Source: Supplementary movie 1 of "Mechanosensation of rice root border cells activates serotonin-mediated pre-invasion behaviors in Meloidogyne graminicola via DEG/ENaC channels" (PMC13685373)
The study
The authors expose freshly hatched, preparasitic second-stage juveniles of the rice root-knot nematode Meloidogyne graminicola to material from rice root tips (root exudates, root border cells or tissue extracts) and examine behaviour and gene expression. Root border cells are cells shed from the root cap; in rice they are typically elongated and form adherent clusters. The stylet is the nematode's hollow mouth spear.

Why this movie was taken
It accompanies the first comparison of root-tip materials, made with the rice variety Nipponbare. It appears to be a single-panel, unstained transmitted-light view of a juvenile beside a cluster of root border cells. There are no fluorescent markers and no labels. Exposure in the assays was 1 h at 25 °C, but whether that applies to this clip is not stated. Frame interval, duration and scale are not given (128 frames). The small round object near the worm's tip is not identified.

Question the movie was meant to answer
What, if anything, does the juvenile do with its head and stylet when it is at the root border cells?

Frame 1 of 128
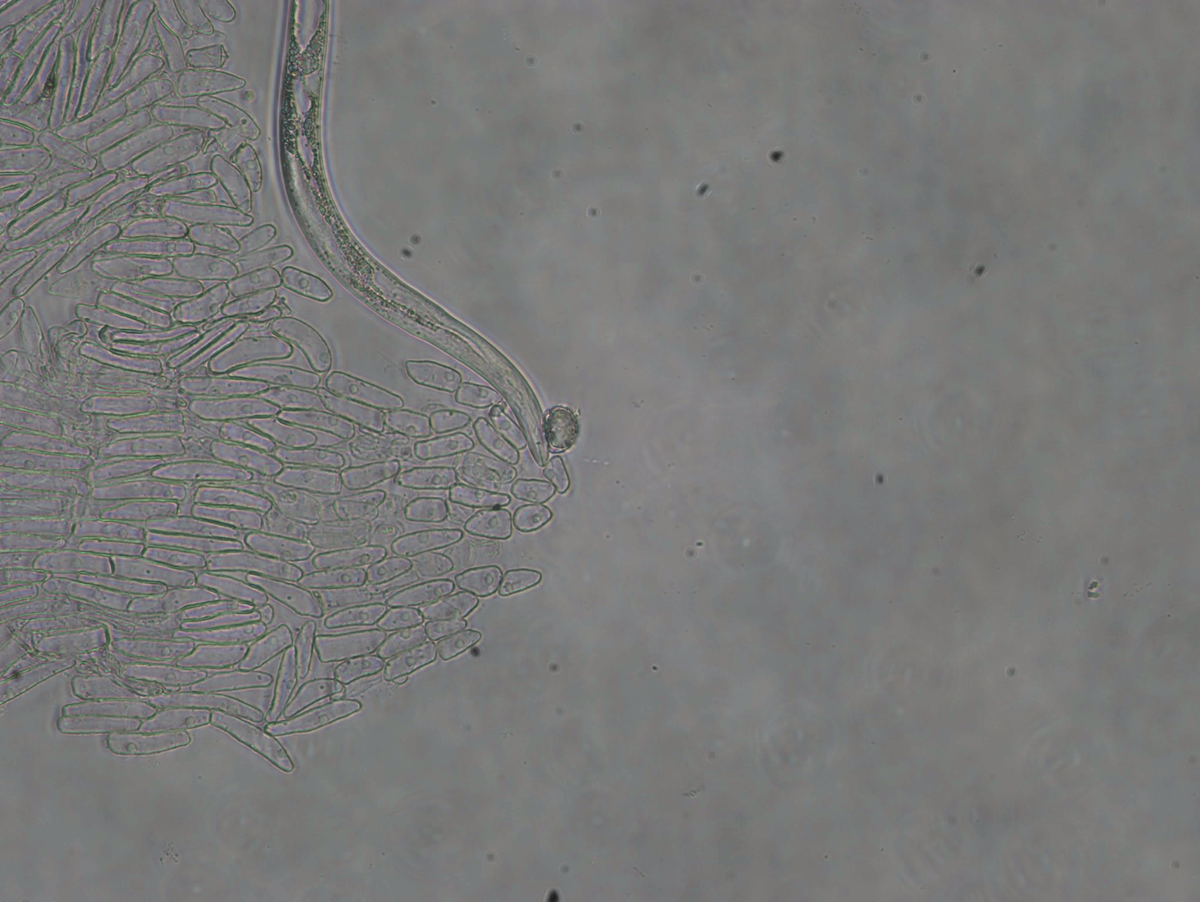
A preparasitic juvenile of *Meloidogyne graminicola* lies along the edge of a raft of rice root border cells. These cells are shed from the root cap but remain loosely attached, probably by mucilage that is not visible here. They keep their elongated, walled shapes, lie in files that fan out into smaller cells at the margin, and in several a rounded body, probably the nucleus, can be made out. The juvenile does not feed until it is inside a root, so it lives on stored lipid, which probably accounts for much of the dark granularity along its mid-body.

In root-knot nematodes generally, sense organs at the head detect root chemicals. The stylet, driven by protractor muscles, probes and pierces walls and delivers gland secretions. The experiment asks whether detached border cells, without an intact root, are enough to elicit this head and stylet behaviour.

The end at the raft is the head. A thin stylet runs back from the lips to a dark basal knob, the lumen of the pharynx continues behind it, and farther back an oval body with a dark central slit has the position of the median bulb. The lips rest at the edge of a small border cell, and an unidentified round object touches the side of the head. One frame cannot show thrusting, secretion or penetration, so the starting state is close head contact, with probing still to be tested.

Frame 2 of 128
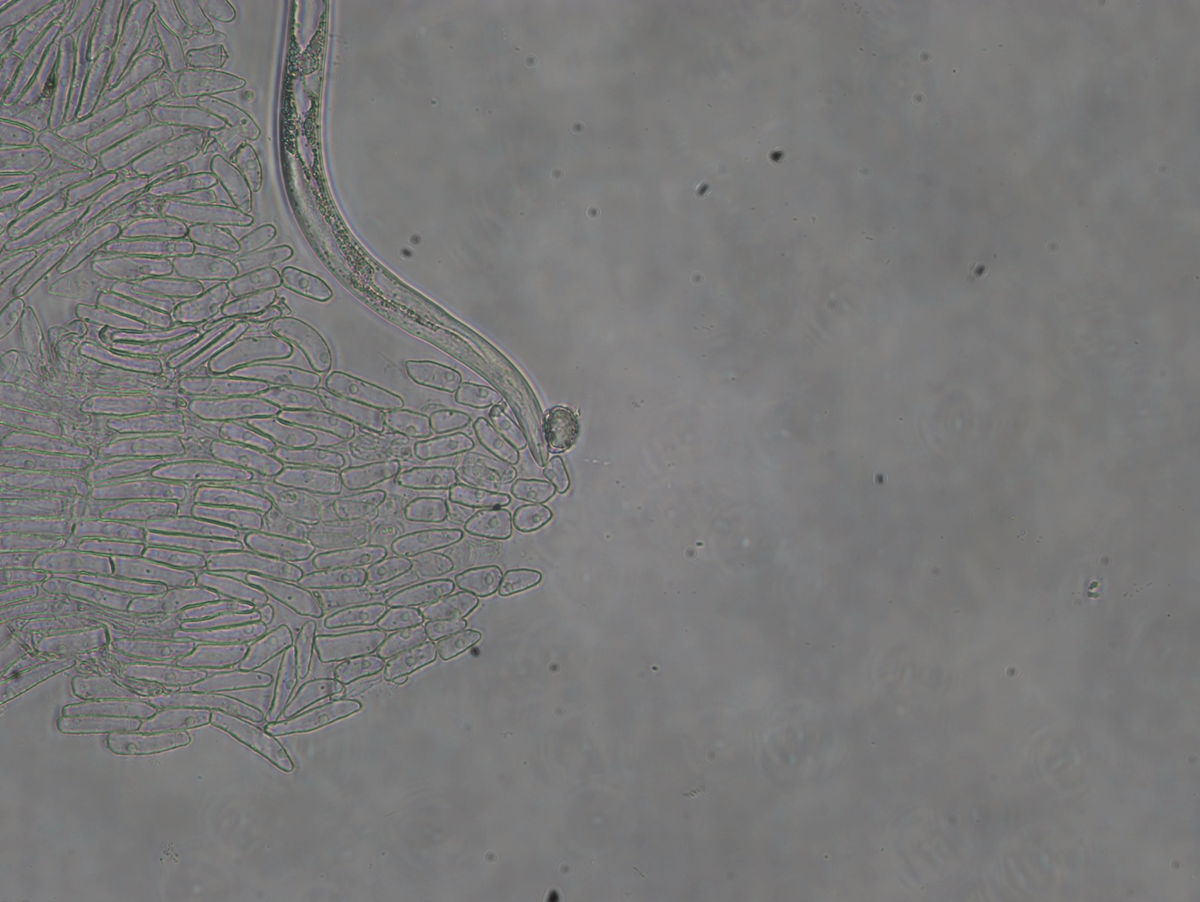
The juvenile's stylet moves while its body stays put. Between these two frames the basal knob slides toward the lips by roughly a fourteenth of the stylet's length, as expected if the protractor muscles, which run from the knobs to the head framework, have shortened. The lips, the round object beside the head and the neighbouring border cells do not shift with it, so the stylet is sliding inside a stationary head.

The body curve is also unchanged. Root-knot juveniles crawl by alternating contraction of dorsal and ventral muscles against a pressurised body cavity, so the worm is neither crawling nor sweeping its head here. One forward movement does not yet make a rhythm, and it does not show that the stylet has left the mouth or that the border cells caused it.

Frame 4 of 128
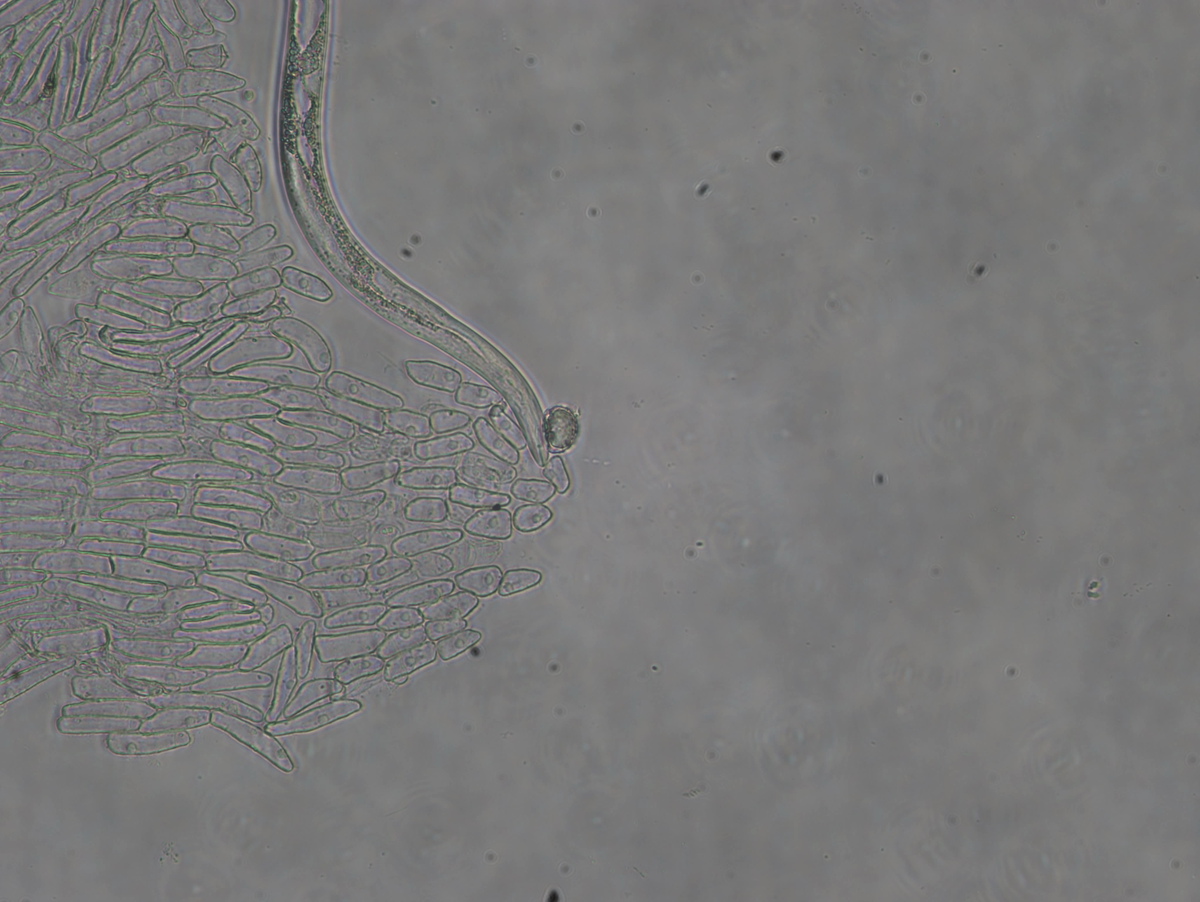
The juvenile thrusts its stylet again. The knob returns almost to its rear position by frame 3 and then drives forward at frame 4 by about a tenth of the stylet's length. Forward and back movement along one axis is what defines a stylet thrust in other plant-parasitic nematodes, where the knob moving forward and returning is scored as one stroke [PMC7556481], so these are strokes rather than a single change of posture.

The head outline, the body curve and the border cells hold still, so the force is not visibly rocking the neighbours. The stylet point cannot be seen passing the lips. The border cells keep their outlines, which gives no sign of a breached wall, although a small puncture could go unseen.

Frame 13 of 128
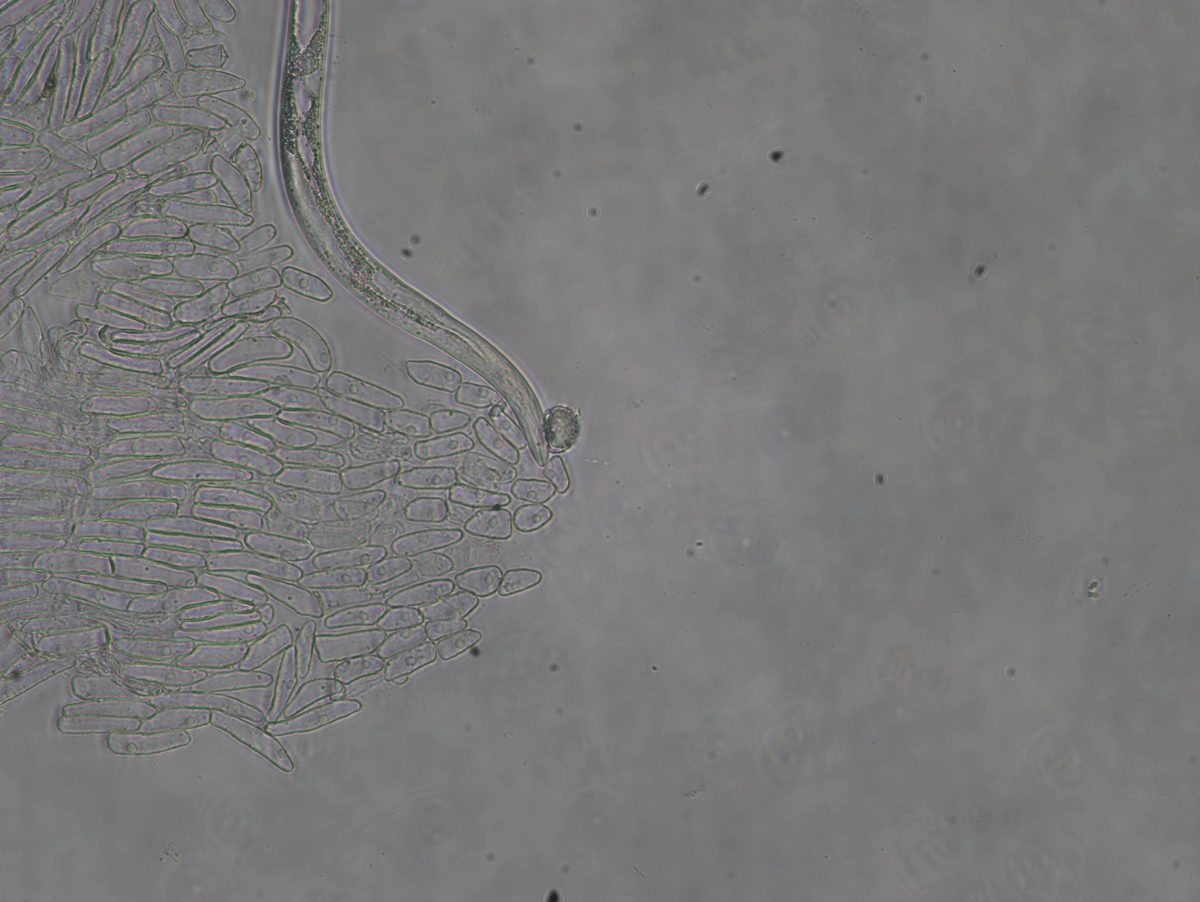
The juvenile probes repeatedly with its stylet while its trunk rests. Two more forward strokes, at frames 7 and 12, each carry the knob forward by about a tenth of the stylet's length, and between them it rests in the rear position for several frames. The forward movement is quick and the return more gradual, which fits active contraction of the protractor muscles followed by a slower, probably elastic, recoil. There is no head sweep, withdrawal or advance, and the granules along the mid-body keep their arrangement.

The border cells are not inert either. In cells beside the head, small bodies and strands of cytoplasm shift position over these frames while the walls stay fixed, so at least some of these cells are probably alive. The faint row of specks just beyond the head neither lengthens nor drifts, and nothing shows the worm releasing it.

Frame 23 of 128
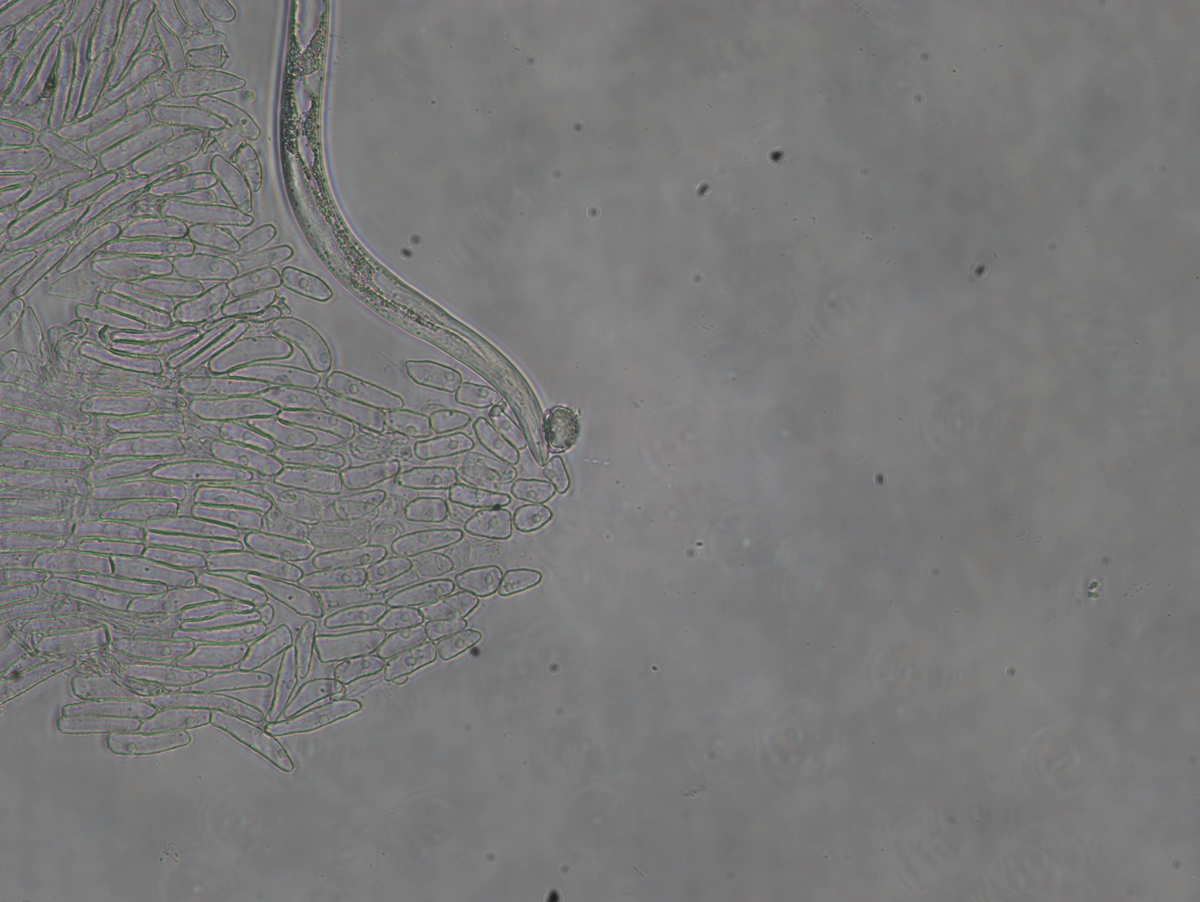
The juvenile keeps thrusting its stylet. The knob comes forward around frames 15–16 and again at frame 19, the deepest stroke of this interval, then slides back over the next few frames and rests at the rear. Behind the knob the lining of the pharynx bends and straightens with the stylet, as a flexible tube fixed farther back would. The head outline, the body curve and the mid-body granules hold still.

Rhythmic muscle action shows that the worm is alive and is not fully quiescent: its crawling is suspended but its stylet is active. Root-cap exudates of legumes and maize have been reported to slow plant-parasitic nematodes, sometimes to quiescence [PMC4286403], whereas *Arabidopsis* root exudates trigger stylet thrusting in *Meloidogyne incognita* [PMC3625231]. The behaviour here resembles the second more closely, but no worm without border cells is shown, so the cause remains open.

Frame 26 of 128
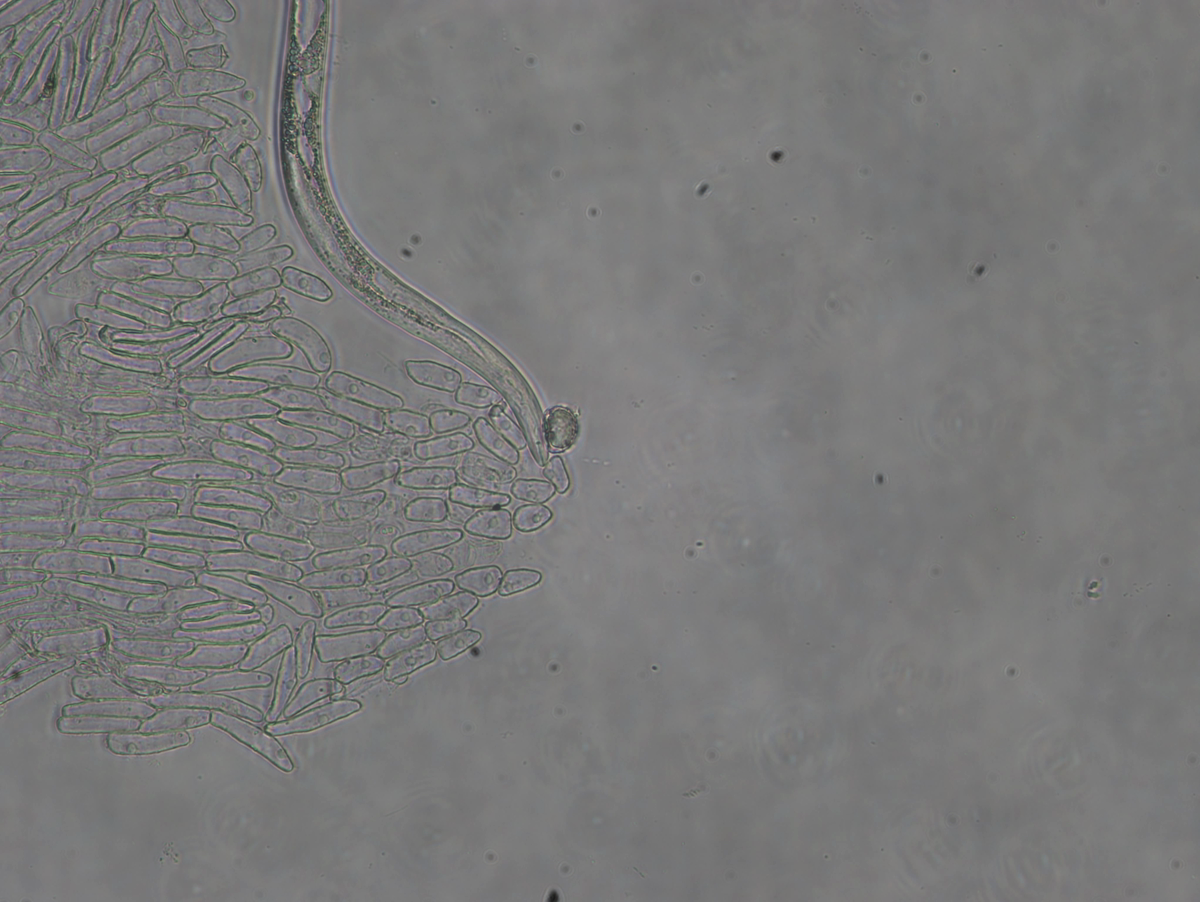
The juvenile makes another stylet thrust, with the knob forward at frame 24 and back near its rear position by frame 26. The line along the axis behind the lips is the stylet: it ends in a dark knob and slides lengthwise, which a cuticular edge or a fold would not do.

The head stays lodged between the marginal border cells and the round object, without sweeping or withdrawing. The nearest border cells keep their outlines, with no sign of leakage. The row of specks beyond the head is unchanged, which argues against release of visible material but not against secretion too fine or transparent to see.

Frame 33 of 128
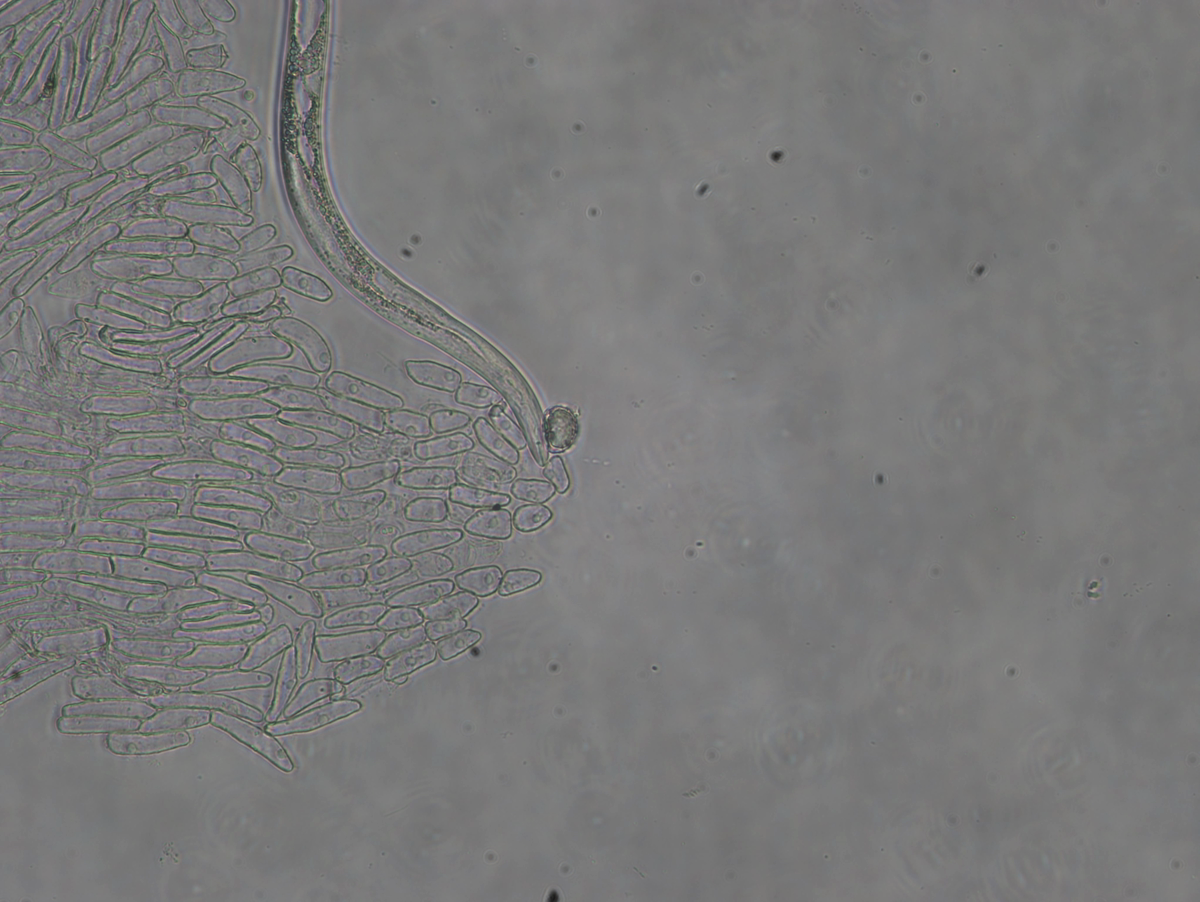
The juvenile thrusts its stylet twice more, at frames 28 and 31, about three frames apart, so probing has become a sustained activity rather than an isolated event. Each time the knob moves forward by about an eighth of the stylet's length and returns. Neither the round object nor the small border cell at the lips rocks with the strokes. Root-knot juveniles generally brace the head while the stylet thrusts, and here the head itself does not recoil, so the worm is probably well supported by its surroundings or is pushing only gently.

The stylet point is not seen beyond the lips and the border cells keep their shape, so the strokes are compatible with tapping at a wall or with movement mostly inside the mouth. They do not show penetration.

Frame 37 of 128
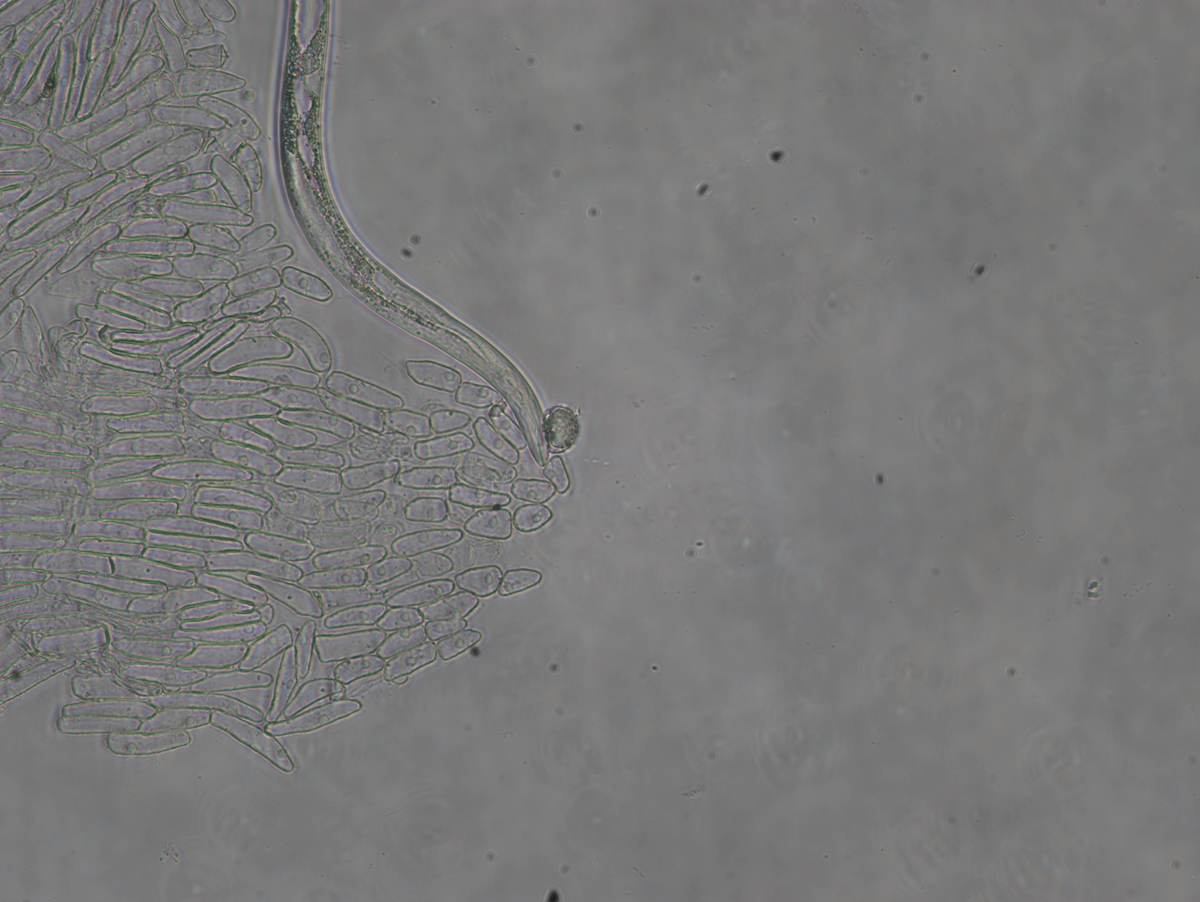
The juvenile completes one stylet thrust around frame 35 and is beginning another at frame 37, where the knob is already moving forward. The lips stay between the marginal border cells and the round object, without a sweep or retreat.

Published *M. graminicola* juveniles have a stylet about 11–14 µm long [PMC9583412]. If this worm's is of average length, each stroke carries the knob roughly 1.5 µm. That is a short movement, enough to tap or press against a wall but not necessarily to push the point far into a cell. The neighbouring cells keep their walls, so there is no sign of wounding.

